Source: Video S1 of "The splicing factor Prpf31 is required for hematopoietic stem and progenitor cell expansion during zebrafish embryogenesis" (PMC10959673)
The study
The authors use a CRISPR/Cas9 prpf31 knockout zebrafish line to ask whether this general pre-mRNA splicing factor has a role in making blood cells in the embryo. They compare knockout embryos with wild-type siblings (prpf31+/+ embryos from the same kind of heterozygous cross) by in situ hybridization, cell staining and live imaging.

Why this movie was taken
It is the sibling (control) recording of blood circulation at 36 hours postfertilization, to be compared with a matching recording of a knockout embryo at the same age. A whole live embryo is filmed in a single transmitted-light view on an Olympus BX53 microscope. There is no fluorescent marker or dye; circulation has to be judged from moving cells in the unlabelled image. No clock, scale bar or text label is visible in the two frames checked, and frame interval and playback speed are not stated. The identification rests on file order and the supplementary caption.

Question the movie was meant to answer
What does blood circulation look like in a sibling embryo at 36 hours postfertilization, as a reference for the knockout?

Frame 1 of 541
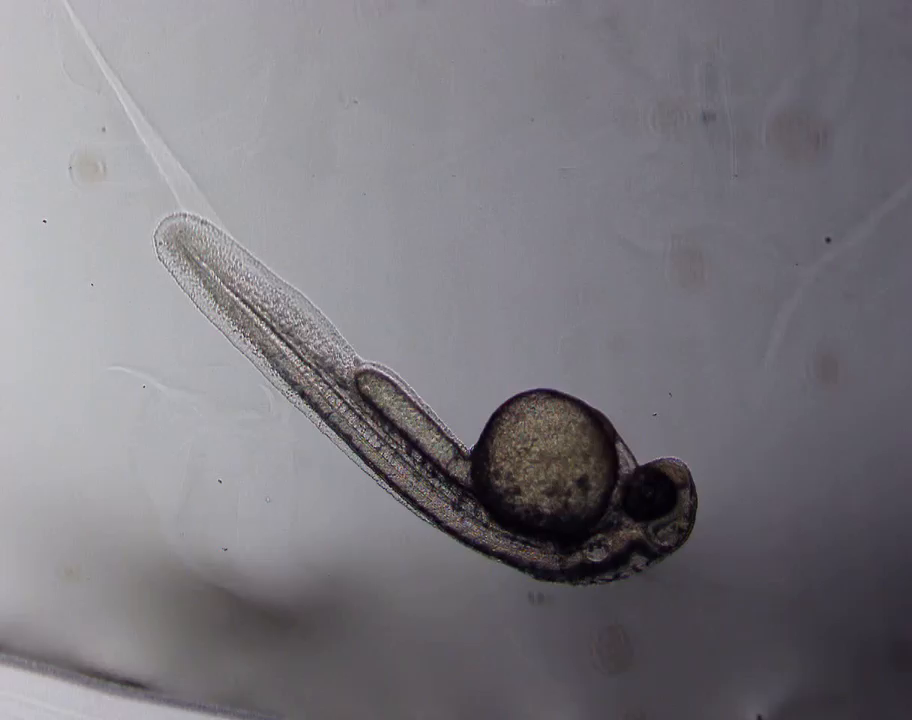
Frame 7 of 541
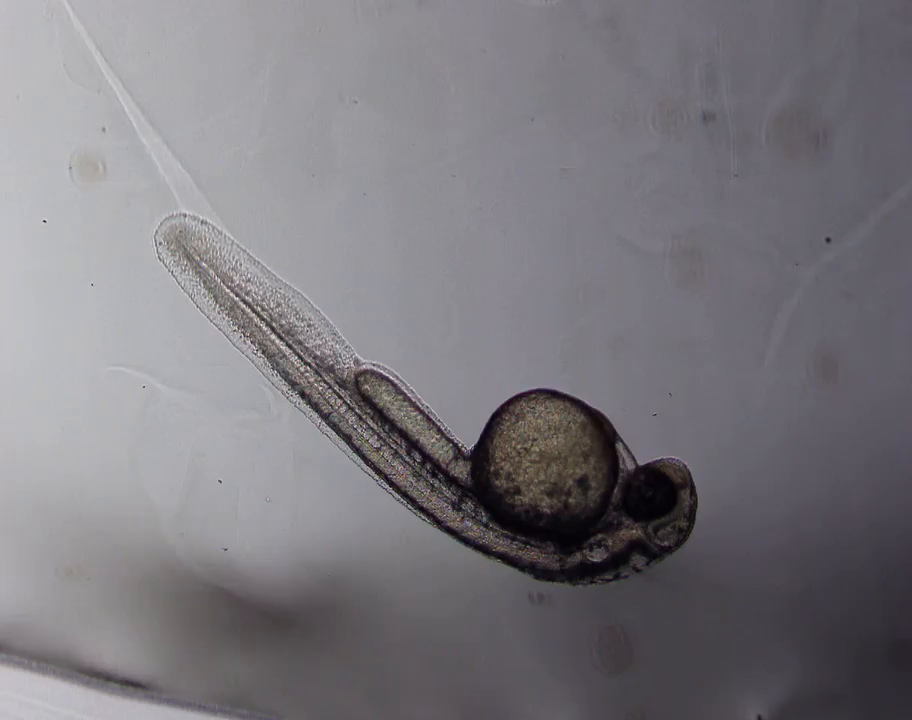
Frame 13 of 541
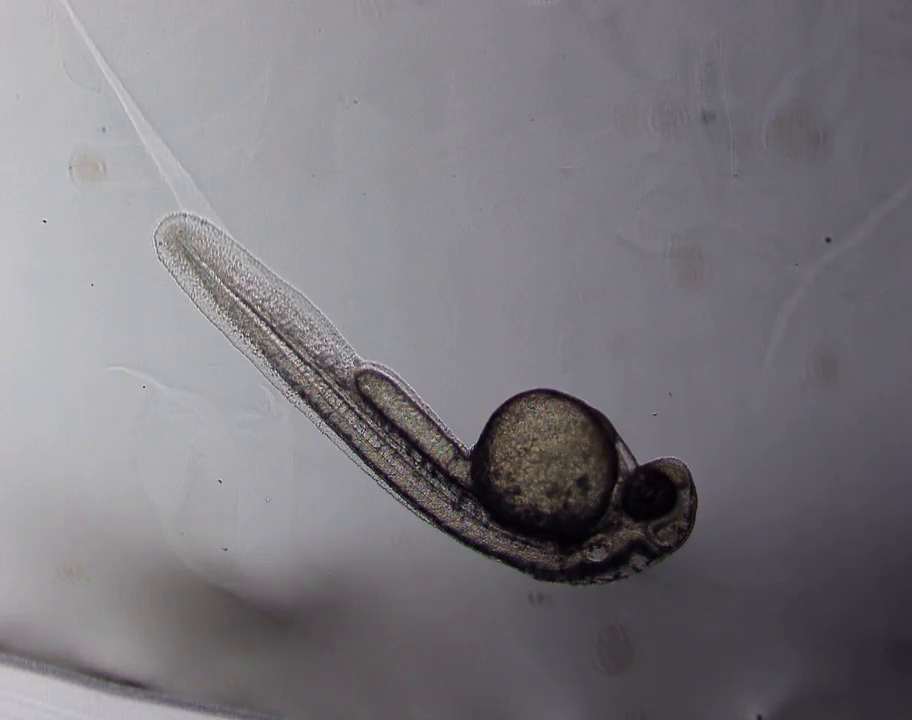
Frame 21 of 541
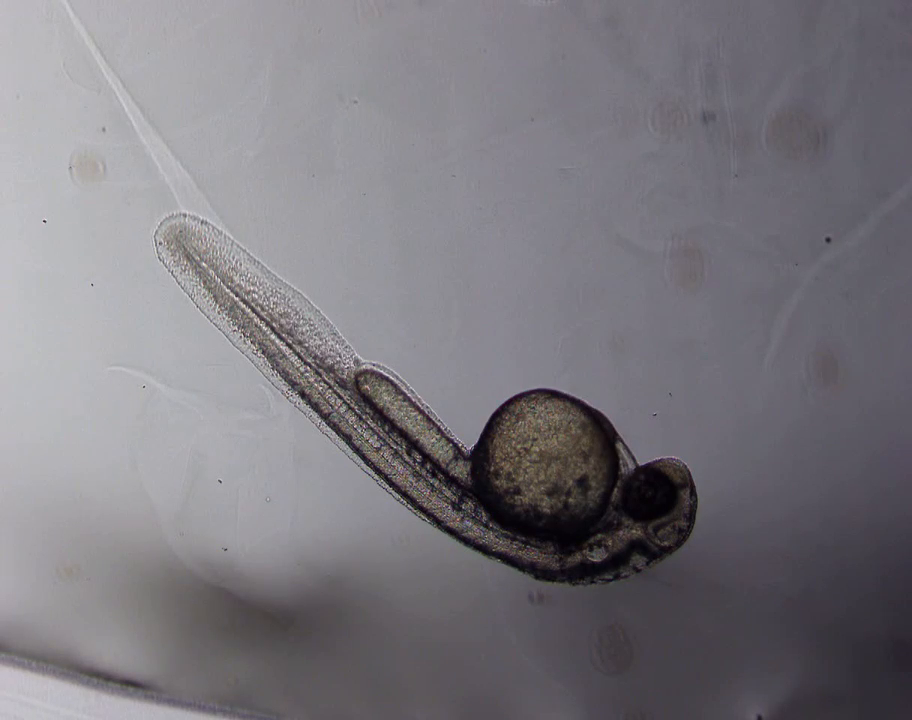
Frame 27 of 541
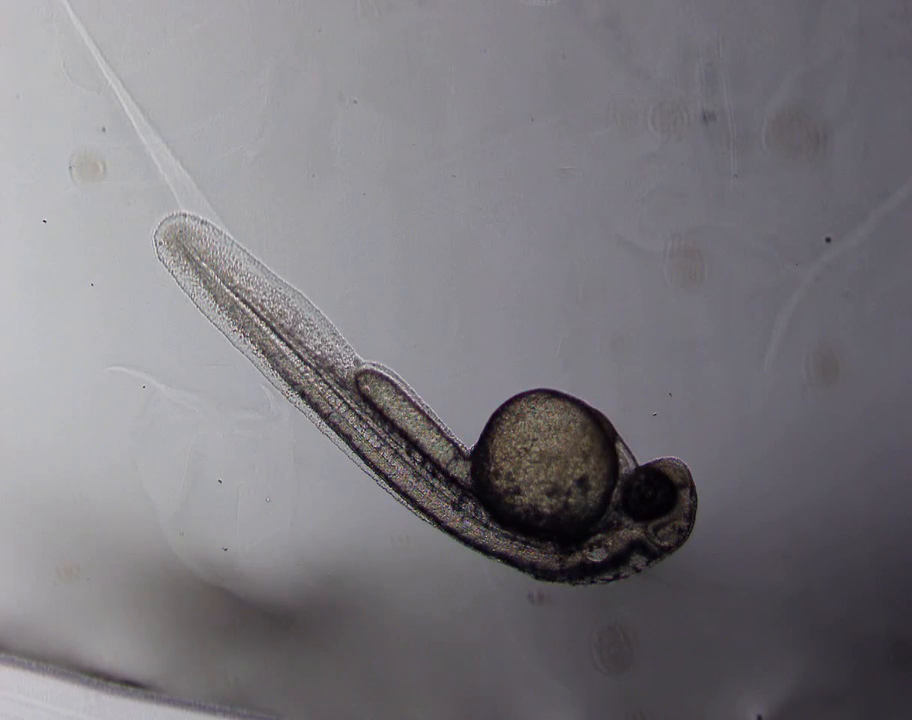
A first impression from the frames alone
The file labelled 36-hour knockout is very probably the same embryo as this sibling. The earlier file comparison recorded in the summary found that pigment spots, yolk grain and floating debris match after a small shift, and that the heart has the same period in frames. Melanophore patterns and loose debris should not coincide between two animals. If the match holds, this pair of files says nothing about whether circulation is normal or reduced without Prpf31 at 36 hours. File order in the download, an upload mix-up or a mislabelled copy could each explain it. The frames shown here contain only the sibling, so the match cannot be rechecked from them.

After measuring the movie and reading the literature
Control and knockout videos show the same embryo
The two 36-hour videos offered as a normal zebrafish embryo and a Prpf31 knockout embryo are very probably two separate recordings of the same animal, so this one pair cannot show that circulation is the same with and without the gene.

What could not be tested comes first: no acquisition files, no genotype of the filmed embryo, and no different embryo of the same age to serve as a control.

A circulation comparison needs two animals. The source paper says that prpf31 knockout embryos have circulation 'identical' to siblings at 36 hours and cites Videos S1 and S2. The pixels indicate that these two clips, the only 36-hour pair, show one animal.

The clips share a field displaced by about 6 by 21 pixels. Shared debris proves only a shared dish, so the animal itself was tested. Outline patches can match by chance between animals, at up to 0.94, so the decisive test is the grain inside the yolk. Twelve of twelve patches, searched over the whole of S2, land at the common shift with correlations of 0.80-0.97. Nothing else in S2, nor in the yolks of the two older larvae at any tested angle, mirror state or scale, exceeds 0.69. Ten of ten dark yolk spots return and can be paired by eye. Yolk spots moved about 0.3 pixel relative to the debris, which swapping embryos would hardly allow (inference).

The fit is not perfect. The embryo departs from a rigid shift by 1-2 pixels, more at a few edges, while the background does not. S2 is about a tenth softer on the embryo. Slight refocus would do both, but small movement is not excluded. Twenty-two of 89 specks were not found again.

Nor are the clips one recording saved twice. No S2 frame reproduces the blood-cell pattern of an S1 frame: best correlation 0.31, best average at any lag 0.04, against 0.86 and 0.82 for a simulated degraded copy. The heart period is almost the same, 24.4 and 24.5 frames, as expected of one heart but not specific to it.

Which genotype the embryo has cannot be told, since the earlier paper reports no obvious body defect until 48 hours. How the labels arose is untested; a file-selection slip is simplest, and intent is not addressed.

The consequence is narrow. The conclusion of intact early blood formation also cites in situ hybridization and staining, which this does not touch, and the 3-day pair shows two animals. No main figure shows live circulation at 36 hours; supplement legends describe none, though those images could not be opened. The nearest known case is a published correction of a duplicated supplementary video. What is new is only that this pair is affected: a matter for the record, with little new biology.

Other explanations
1) Two embryos placed in turn in one dish: explains shared debris and could suit the non-rigid offsets. Against: yolk grain and pigment match in 12 of 12 and 10 of 10 cases, and yolk spots moved about 0.3 px relative to the debris. No different same-age embryo was available as a control. About 0.01.
2) One recording, shifted and re-encoded: against, no matching blood-cell frames with a working simulated positive control, different lengths, and offsets that differ between embryo and background. About 0.01; the animal would still be the same.
3) Fixed optical dirt or vignetting: against, the match is at a 21 px offset and holds inside the animal. About 0.
4) Mix-up by the archive or publisher rather than the authors: untested; it would change the cause only.
5) The embryo is a knockout and S1 is the wrong file: untested. The earlier paper reports no obvious defect until 48 hpf, so shape cannot decide.

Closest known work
PMC9341042 (opened), nearest: a published correction because one supplementary video had been duplicated in place of another. Same: a control/experimental video pair not showing what its labels say. Different: mouse infection study, and one file repeated rather than two takes of one animal. 
PMC10959673 (source; passages read and all main figures viewed): makes the claim that cites this pair and reports no duplication. 
PMC7913766 (passages read): earlier paper on the prpf31 knockout; no obvious body defect until 48 hpf. 
PMC4941872 (abstract only): 3.8% of 20,621 papers had problematic figure images; not videos. 
Left as new: that this particular pair is affected. No correction was found in searches 19, 27, 28, which cover openly licensed PMC only.

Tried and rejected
S2 as a shifted copy of S1: rejected over all frame pairs and a 3x3 grid of registrations, with a simulated positive control. First different-animal control: edge-rich patches reached r=0.93-0.94 in other animals, so it was not relied on and was replaced by yolk-interior texture. A purely rigid shift: rejected for the embryo. Debris alone as proof of one animal: rejected, since stationary debris shows only one dish. The small difference in motion (6.00 vs 5.82) is within what retake or focus might give; not read as biology. Elapsed time between takes could not be found. Supplement figure images could not be opened. One registration call failed on a software argument and was redone.

